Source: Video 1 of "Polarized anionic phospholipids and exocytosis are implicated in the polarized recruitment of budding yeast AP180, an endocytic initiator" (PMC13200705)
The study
The authors tag the v-SNARE Snc2, a membrane protein carried by secretory vesicles and retrieved by endocytosis, at its own chromosomal locus in Saccharomyces cerevisiae. They film it in live cells and ask how it relates to the endocytic machinery in mother and daughter cells (buds).

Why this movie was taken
It is part of the basic description of Snc2 in cells not treated with drugs. The strain lacks SNC1 (snc1∆) and expresses GFP-Snc2 (green) from its endogenous promoter. The caption also lists the endocytic protein Sla1-mScarlet (magenta), but only green is evident in the two frames checked. Single panel; a white dashed line outlines a budded cell. Moving arrowheads added by the authors mark chosen Snc2-positive compartments. Nikon NSPARC confocal, about 0.6 s per frame, about 3 min; the printed clock runs from 0 to 167 s. Scale bar 2 µm (stated once, at the end of the movie captions).

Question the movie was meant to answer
Where is Snc2 in the mother and daughter cell, and do Snc2-positive compartments change position over time, and if so how?

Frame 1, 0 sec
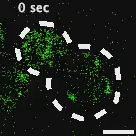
Budding yeast grows by sending secretory vesicles along actin cables, carried by the myosin V Myo2, into the daughter. Snc2 is a v-SNARE on those vesicles: it pairs with plasma-membrane t-SNAREs to drive fusion, and is then left in the surface membrane. From other work, clathrin-mediated endocytosis retrieves it and returns it through endosomes and the trans-Golgi network (TGN) for another round. Because this strain lacks the paralogue Snc1, GFP-Snc2 reports the cell's only exocytic Snc v-SNARE, at native expression. The movie asks where that pool sits and whether its compartments travel between mother and daughter.

At the start the cell is strongly polarised. The bud, about 3 µm across and so already well grown, is filled with dense, granular Snc2 with a brighter patch inside, as expected if vesicles and recycling membranes concentrate where growth is under way. The larger mother holds far less, mostly in a few separate compartments near its periphery, with a dim scatter between them; these are probably TGN or endosomes, since single vesicles of about 100 nm should look smaller. Little Snc2 lies near the neck. Neither compartment shows a continuous Snc2 rim, though sparse photons could hide a faint one. Sla1 is not evident, so endocytic sites cannot be placed, and one frame cannot reveal movement.

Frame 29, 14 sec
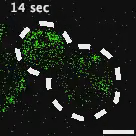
The daughter keeps most of the Snc2, about three times the mother's average density, and part of its internal pool moves outward. Photon noise makes the outlines flicker, but the main patches last many seconds. The bright central patch seen at the start fades by 12–14 s. Meanwhile a second compact body, visible from about 6 s in mid-bud, heads for the distal cortex and has covered about half a micrometre by 14 s. Snc2 therefore becomes nearly twice as dense in the distal half as near the neck, as vesicles or an endosome gathering beneath the surface would produce.

In the mother, the two compartments on the side away from the neck persist and wander by less than about half a micrometre; the lower of these loosens and shifts slightly inward. Such confined, undirected movement fits TGN or endosomes better than secretory vesicles on Myo2, which in other work travel at about 3 µm/s [PMC9671497]. The third compartment holds its brightness for about 6 s, then dims and stays faint, probably by leaving the focal plane, since Golgi maturation usually takes longer. Faint Snc2 scatter now extends on the mother's side toward the neck, but no compartment can be followed into the bud.

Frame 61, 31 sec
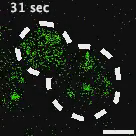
The mother's Snc2 compartments now rearrange more than the earlier half-micrometre excursions suggested. The broad compartment at the far side of the mother resolves into two. A compact, brighter body moves about 1 µm inward, mostly between 14 and 23 s, then slows, while a weaker one remains near the cortex. This could be a TGN or endosomal membrane dividing, or two overlapping organelles separating. At roughly 0.1–0.2 µm/s the inward movement is well below typical Myo2 vesicle transport, and it does not lead into the bud.

On the adjacent flank, two Snc2 spots give way to one structure, which by 31 s stretches about 1 µm from the cortex inward. Fusion, close apposition or a tubulating endosome are all possible. Across the mother, a weak compartment brightens nearly in place, as membrane returning to focus would.

The daughter stays richest in Snc2 and keeps its distal bias. The body that moved outward reaches the distal cortex by about 16 s, spreads along it, and is still there at 31 s, with the distal half about twice as dense as the neck half through most of the interval. Such persistence suggests a cortex-associated endosome, TGN element or vesicle cluster rather than single vesicles, which should fuse or scatter sooner. Again, no compartment visibly crosses the neck.

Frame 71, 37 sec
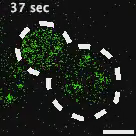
Snc2 compartments keep drifting through the mother's interior, and the compact body that left the far cortex has not stopped: its earlier slowing was only a pause. Over these 6 s it moves about 0.5 µm further, nearly 0.1 µm/s, into the neck-side half of the mother. Its weaker neighbour shifts first and then stays nearly still, so the gap between them narrows to under 1 µm. They may be about to meet, but diffuse signal between them does not establish contact or fusion. The remaining cortical compartment also edges inward by about half a micrometre.

The consistent heading hints at more than random jostling, perhaps tethering to actin or cytoplasmic flow, though the path is still short for excluding confined diffusion. The elongated flank structure becomes compact by about 33 s and then loosens, with no visible fission, so a stable tubule is less likely. In the daughter, the distal cortical patch dims but stays in place, while Snc2 collects more loosely along one lateral flank. The distal half remains about 1.6 times as dense as the neck half, and no compartment visibly crosses the neck.

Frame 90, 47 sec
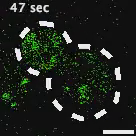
The mother's Snc2 compartments now seem to meet and part rather than travel steadily toward the bud. The compact body stops drifting neckward, dims briefly near 42 s, then reappears and moves back by up to about half a micrometre. That reversal weakens the earlier hint of directed movement and fits confined or locally tethered motion. Its weaker neighbour stays separate, so the expected meeting does not happen.

Instead, a second compartment brightens near the mother's lower cortex from 38 s. By 45 s the two lie just under 1 µm apart, and by 47 s they form one elongated body over 1 µm long. Homotypic endosome or TGN fusion is possible, but so is overlap in projection. The flank structure shows two spots at 40 s, then one, and fades by 47 s, more like focal drift than turnover.

The daughter remains richest, with a patch now beside the neck; no compartment can be traced across, so its origin is unknown.

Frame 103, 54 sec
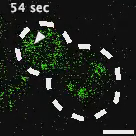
The mother's Snc2 compartments touch and part without clearly fusing. The elongated body seen at 47 s separates by 51 s into two foci under 1 µm apart. The lower focus brightens while the two are still distinct, and the upper one then slides away inward and fades, leaving a single compact focus by 54 s. The remaining body gains no Snc2 as its neighbour disappears, so loss of the upper element from focus fits better than fusion. Two organelles jostling, briefly tethered, or overlapping in projection would explain the contact. The faded flank compartment brightens again in roughly the same place, supporting focal drift over Snc2 loss. A weaker compartment on the bud-facing side stays separate and shifts by only about 0.3 µm.

In the daughter, the patch nearest the neck weakens by about 49 s and strengthens again from 52 s, while another on the basal cortex stays put, so some membrane remains in this region throughout. From 51 s the authors mark a compartment in the distal half, on a body already visible there when the interval began. It is probably TGN or endosomal membrane amid dense vesicles, since its edges are poorly resolved. It stays nearly in place until 54 s, showing no transport toward the mother yet.

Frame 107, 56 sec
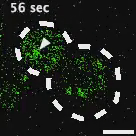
In the daughter, the authors' marked Snc2 compartment now leaves its position in the distal half and shifts about 0.5 µm inward, partly toward the neck. It loosens and brightens in place first, then moves more clearly after 55 s and is more compact by 56 s. At roughly 0.2–0.25 µm/s, this runs away from the distal cortex, opposite to Myo2-driven delivery. In other yeast work, actin cables flow from the bud back toward the mother at about 0.3 µm/s, and early endosomes move in an actin-dependent way at about 0.1 µm/s [PMC4775215], so cable-linked retrograde movement is plausible. The path is short, though, and a reshuffling vesicle cluster could look similar. The compartment is still well inside the bud.

Other Snc2 patches nearer the neck persist over the same 2 s with only modest changes in brightness, and none moves into the mother. In the mother, the bright lower compartment and its bud-facing neighbour stay separate, about 0.8 µm apart, while the flank compartment loosens into scatter, probably by defocus. Nothing visibly crosses the neck.

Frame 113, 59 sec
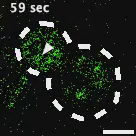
The daughter's marked Snc2 compartment continues down one flank of the bud toward its base. The authors' marker advances about 0.4 µm, or roughly 0.15 µm/s, slower than before but on the same heading. That is compatible with retrograde movement on actin cables. The compartment dims and loses its compact outline, but it remains traceable on its flank, while a second body brightens in the bud's neck-side half on the opposite side and weaker patches appear at the base between them. Together they form a V of Snc2 membrane pointing at the base by 58 s. Several endosomes or vesicle clusters occupying this half explain this better than one organelle spreading. Meanwhile the distal half thins, so by 59 s it is no longer the denser one.

In the mother, the smaller of the two lower compartments fades almost at once, while the larger stays within about 0.3 µm and broadens without clearly gaining Snc2. Defocus is therefore as likely as fusion. The flank compartment refocuses near its old position, again favouring axial drift. No Snc2 compartment traceably crosses the neck.

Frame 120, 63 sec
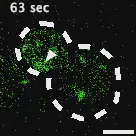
The daughter's marked Snc2 compartment reaches the bud's base, and its return as one bright concentration strengthens the case that it is a coherent organelle. The V of patches seen at 59 s gives way by 61 s to one body about 1 µm wide on the basal flank, which then stays nearly in place to 63 s, while granular Snc2 persists in the rest of the bud. The authors' marker advances about 0.45 µm, near 0.1 µm/s, on the same heading. The daughter's polarity has now reversed: its distal half holds only about 0.7 times the Snc2 density of its neck-side half. Cable-linked retrograde movement remains possible, with the organelle now slowing or tethered near the bud cortex. Endosomes or vesicles clustering locally would look similar, however. The body is also still about 1.6 µm from the centre of the neck, so its path has followed the bud's flank more than headed for the opening.

In the mother, the larger compartment loosens and compacts again within about 0.2 µm, as if tethered, and the flank compartment fades, again probably by defocus. The weak bud-facing compartment sharpens in place. The neck shows no Snc2 compartment passing through it.

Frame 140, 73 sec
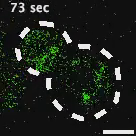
The daughter's retrograde movement seems to stall: Snc2 membrane stays along the bud's basal flank instead of entering the mother. The authors' marker is gone after 63 s, and the patch spreads, shifts by about 0.4 µm and reforms near the cortex without net advance, still about 1.6 µm from the neck's centre. By 73 s it stretches inward toward a second compartment in the neck-side half, which brightens steadily but stays within about 0.3 µm throughout. Tethering or a brief meeting of organelles could explain this, but the gap is grainy and fusion is not shown. With both bodies there, the neck-side half remains the denser one.

In the mother, the bright compartment compacts and creeps about 0.35 µm away from the bud, while after 64 s the weak bud-facing one moves about 0.6 µm toward the neck, dimming. These opposed, slow motions argue against bulk cytoplasmic flow and fit local tethering or confined diffusion. The flank compartment scatters, refocuses and elongates again. Only faint Snc2 scatter spans the neck.

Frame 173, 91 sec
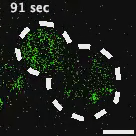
The daughter's retrograde movement ends without delivery to the mother. From 74 to 76 s Snc2 bridges the basal body and the neck-facing one, about 1.3 µm apart, as a thin membrane link, a chain of small elements or overlap in projection would. The link then breaks: by 80 s the basal Snc2 has backed about 0.6 µm along the flank toward the distal end and loosened. The neck-facing body remains within about 0.2 µm, dims and brightens by 85 s, then weakens, so it behaves as one persistent, perhaps tethered organelle moving in and out of focus. By 91 s Snc2 surrounds a dimmer centre and is strongest along one flank. Vesicles and endosomes around an unlabelled organelle, such as a vacuole or nucleus, could produce this, but photons are too sparse to call it plasma membrane.

In the mother, the weak bud-facing compartment brightens at 76–79 s about 1 µm from the neck, then stalls, fades and spreads, ending its approach. The bright compartment wanders back and forth within about 0.6 µm, supporting confined motion. The flank compartment dims and refocuses, while another sharpens by the lower cortex from 85 s. Near 90 s a faint focus begins to show in the neck itself, with no traceable origin on either side.

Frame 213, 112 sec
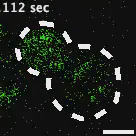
A small Snc2 compartment now sits in the neck itself. It strengthens by 95 s, stays within about 0.2 µm to 112 s, and is about 2.5 times as bright as its surroundings, as an endosome or TGN element tethered near the septin ring might be. Neither entry nor exit is seen, so its direction of travel is unknown. In the daughter, the ring-like arrangement of 91 s is gone by 98 s as the flank patch loosens and the body opposite it shifts inward. A distal compartment grows from the early 90s and holds its place to 112 s, making the distal half again about 1.5 times the denser one. Its persistence fits a cortical endosome or vesicle cluster better than vesicles merely passing through.

In the mother, Snc2 membrane appears about 1 µm inside the neck, compact at 108 s and about 1.5 µm long at 112 s, lying roughly across the mother–bud axis. A tubulating endosome or several aligned organelles could look like this. Signal was already nearby at 101 s, so arrival from the daughter is not shown. The bright lower compartment is lost by 94 s, and two weaker foci lie near its old site at 112 s, so refocusing is as likely as division. The flank compartment thins and stays faint, while a focus on the opposite, lower flank sharpens at about 100–107 s and fades.

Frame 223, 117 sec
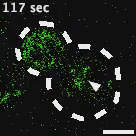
The elongated Snc2 membrane in the mother, which lay across the axis near the neck, now breaks up into separate foci. By 113 s the signal is already compact at its lower end. From 115–116 s a second focus lies about 0.8 µm away, and a weaker third one appears at 117 s, nearer the neck. Several endosomes or TGN elements close together would look like this; a tubule that divides, or passes partly out of focus, remains possible. The main compartment, newly marked by the authors at 117 s, shifts about 0.4 µm, slightly away from the bud, so it shows no transport toward the neck yet.

The compartment that sat in the neck fades after 113–114 s. It cannot be followed into either cell, so defocus is as likely as a crossing. Deeper in the mother, the two foci at the old lower site fade, probably by defocus. In the daughter, the distal compartment stays bright and a second one strengthens on the adjacent distal flank, raising the distal bias. By 117 s Snc2 again surrounds a dim, off-centre area, as exclusion by an unlabelled organelle could cause.

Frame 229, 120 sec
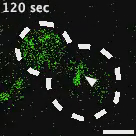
The mother's Snc2 membranes near the neck stay together as a pair that repeatedly looks joined and then separate, with little net transport. At 118 s the bud-facing focus is brighter, then the lower one. By about 120 s they are two compact bodies roughly 1 µm apart, and within one frame they become a single body over 1 µm long. That speed favours neighbouring TGN or endosomal elements, perhaps linked by thin membrane or a shared tether, over full rounds of fission and fusion. A tubule moving through focus remains possible.

The authors' marker advances about 0.4 µm toward the neck (roughly 0.12 µm/s), but the lower body shifts by only about 0.15 µm. Actin-guided movement toward the daughter is therefore not yet evident, and only faint Snc2 scatter lies ahead.

In the daughter, the dim area fills by 118 s, so stable exclusion by an organelle lacks support, while the two distal compartments stay in place.

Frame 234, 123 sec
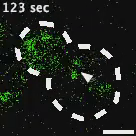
The mother's paired Snc2 membranes now advance together toward the neck, which makes directed movement toward the daughter more credible than at 120 s. The lower body stays put until about 121 s, then shifts roughly 0.35 µm by 123 s, and its partner moves by a similar amount on a similar heading. They look separate, joined, then separate again about 0.8–0.9 µm apart, so moving as a pair suggests a thin membrane link or shared tether rather than independent jostling. In other yeast work, Myo2 draws late Golgi elements along actin cables into the bud; that could act here, but about 0.2 µm/s over so short a path does not exclude confined motion. The lower body remains about 1 µm from the neck, and no Snc2 compartment is seen crossing.

A compartment at the mother's far cortex reappears, broad and grainy, consistent with refocusing. In the daughter, Snc2 stays about twice as dense in the distal half, held in two compact bodies on the distal cortex. Vesicles clustered beneath the surface or cortical endosomes would both fit.

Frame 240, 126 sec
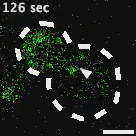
The leading Snc2 membrane in the mother keeps edging toward the neck, but its partner no longer follows the same path. The lower, marked body gains about 0.3 µm, mostly by 125 s, at roughly 0.1 µm/s. The two look continuous around 124 s, then separate. The partner slides about 0.4 µm sideways, roughly parallel to the neck, and dims, leaving them about 1 µm apart. Independent movement of neighbouring TGN or endosomal elements, or release from a temporary tether, fits better than a stable link.

The persistent heading of the leading body modestly favours actin-guided movement, perhaps with Myo2. In other work, early endosomes average about 0.125 µm/s and slow about fivefold when actin is sequestered [PMC4775215], so this pace is ordinary for such organelles, although it still allows confined drift. By 126 s the body lies about 0.8 µm from the neck's centre and extends slightly toward the bud. A small Snc2 focus at the daughter's base need not have come from it, since no crossing is visible.

The compartment at the mother's far cortex compacts, then disperses, as focal drift would cause. In the daughter, the two distal bodies spread toward each other along the cortex, but the distal half stays about twice as dense as the neck half, so Snc2 is held there.

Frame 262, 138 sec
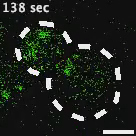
The leading Snc2 membrane in the mother reaches the neck, touches it briefly and then draws back. It gains another 0.4 µm or so by 128–130 s, at up to roughly 0.2 µm/s on the same heading, which strengthens the case for actin-guided movement toward the daughter. For about a second around 129–130 s, Snc2 forms a continuous strand from this body into the neck, with its tip about 0.2 µm on the daughter's side. A deforming endosome or TGN element, drawn out along a cable, would look like this; a separate bud element passing close by could mimic it. The strand is gone by 131–132 s. The body then stretches to about 1 µm along the mother's face of the neck, and by 138 s it has retreated slightly, to about half a micrometre from the neck's centre. It keeps most of its Snc2, so delivery of the compartment is not seen, though transfer of a small amount cannot be excluded. The authors' marker is gone after 132 s.

The partner reaches the same side of the neck and looks continuous with the leading body around 129 s, then sits 0.8–1 µm away and fades, so a shared tether remains possible. A small focus nearer the neck at 138 s has no traceable origin.

In the daughter, Snc2 thins toward the neck and stays in the two distal bodies, joined along the cortex until about 130 s and distinct again from 134 s.

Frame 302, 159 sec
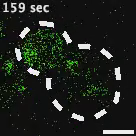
The leading Snc2 membrane stays parked on the mother's side of the neck for another 21 s, as if tethered there rather than travelling into the daughter. It remains within about 0.4 µm and lies about 0.5–0.6 µm from the neck's centre. It is compact and bright at 140–147 s, stretches to about 1 µm at 148–152 s, then compacts and loosens again, as a deformable endosome or TGN element might. The actin-guided movement suspected earlier has therefore lapsed, although its neckward path was real. The tiny focus nearer the neck is gone by 142 s, without a visible crossing.

Deeper in the mother, another compartment emerges from scatter by 142–145 s, is compact at 148 s, and spreads to about 1.7 µm by 159 s with little net travel. Refocusing of existing membrane, or several organelles clustering and loosening, fits better than new formation.

In the daughter, the body at the distal tip fades by about 145 s, while the one on the lateral flank persists as an elongated patch and brightens from 152 s. A smaller body appears on the opposite flank from about 149 s. The daughter's Snc2 therefore shifts between a few lasting compartments while its overall enrichment persists.

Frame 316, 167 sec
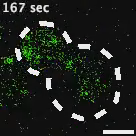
The movie ends with Snc2 still concentrated in the daughter, at more than three times the mother's average density, and the mother's leading membrane still parked by the neck. That body fades and tightens but stays within about 0.25 µm, so tethering, perhaps to actin or the neck-side cortex, still fits, and delivery remains unseen. Deeper in the mother, spread-out Snc2 compacts by 163 s about 0.3 µm farther from the bud, stretches to about 1.5 µm by 165 s and is scattered at 167 s. A deforming endosome or TGN element, or several elements moving through focus, could do this.

The daughter's lateral patch tightens and brightens nearly in place from 160 s to the end, and the smaller body on the opposite flank also holds its position. The daughter's pool thus includes lasting compartments, not only vesicles in rapid flux.

Overall, compartments can move toward the neck from either side at 0.1–0.25 µm/s, then stall. Actin-guided transport is plausible, and one mother compartment briefly reached into the neck, but exchange between mother and daughter is not shown, and without visible Sla1 neither is the link to endocytosis.

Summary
Snc2, a v-SNARE, helps secretory vesicles fuse with the plasma membrane. In other work, endocytosis then retrieves it through endosomes and the TGN for reuse. In this snc1∆ cell, the daughter holds three to four times the mother's average Snc2 density from 0 to 167 s, as expected if vesicles and recycling membranes concentrate near growth. Photon noise makes the daughter's pool look as if it re-forms constantly, but it contains compartments that last from about ten to several tens of seconds and move as bodies. The mother holds a few separate compartments, probably TGN or endosomes, that wander, approach one another and part without proven fusion.

Two slow excursions stand out. From 54 to 63 s, an Snc2 body in the daughter moves about 1.2 µm from the distal half down one flank to the bud's base. There it stalls, still about 1.6 µm from the neck's centre; by 80 s its Snc2 has backed away and loosened. From about 120 to 130 s, a mother compartment moves about 1 µm to the neck, sends a strand into it for about a second, then draws back and parks about 0.5 µm away to the end. Average speeds of 0.1–0.15 µm/s, with faster steps, match early endosomes, whose movement in other work depends on actin [PMC4775215], but confined drift is not excluded. No whole compartment is seen to cross the neck.

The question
The movie answers this largely. It clearly locates Snc2: a dense pool in the daughter and sparser, discrete compartments in the mother (0, 54, 123 and 167 s). The daughter's pool is usually distal, up to about 2.4 times denser in the distal half (16–30 s and 114–167 s). It reverses when the marked body reaches the base (about 0.7 from 60 to 76 s). Compartments do change position. Mother compartments mostly wander locally, but one takes a net path to the neck (117–130 s; compare 123 and 130 s). The daughter's marked body moves to its base (54–63 s; stalled by 73 s). The movie does not show completed exchange between mother and daughter, a motor or track, or a link to Sla1. Sparse photons and one focal plane limit tracking.

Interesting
Snc2 membrane lingers at the neck. A small compartment sits in the opening itself from about 95 to 113 s, and the mother's leading membrane touches it at 129–130 s, then waits beside it to 167 s. These could be tethered to actin or the neck cortex, or be waiting for capture by Myo2. I am fairly sure of the pauses, less of the strand, and not of the cause. Imaging with septin and actin-cable markers, then latrunculin A or a conditional myo2 mutant, would test this.

Neighbouring compartments repeatedly look joined, then separate, in the mother (47–54 s, 117–126 s) and in the daughter (74–76 s). This could be brief tethering, a thin membrane link or overlap in projection; confidence in real contact is low. At 54 s the surviving focus gains no Snc2 when its neighbour disappears, which argues against fusion there. Fast volumetric imaging with Sec7 and an endosomal marker such as Vps21, plus photoactivating one compartment, would show whether Snc2 passes between them.

The daughter shows no sharp Snc2 rim, even when signal is averaged over the movie: it peaks about 0.3–0.4 µm inside the edge. Smaller daughters of the same strain in the companion movie do show a rim when averaged, so too few photons alone is unlikely. The large bud may retrieve Snc2 efficiently or receive less fusion, or the focal plane may miss its equator; confidence is low to moderate. A plasma-membrane marker, several focal planes and an endocytosis-defective Snc2 would distinguish these.

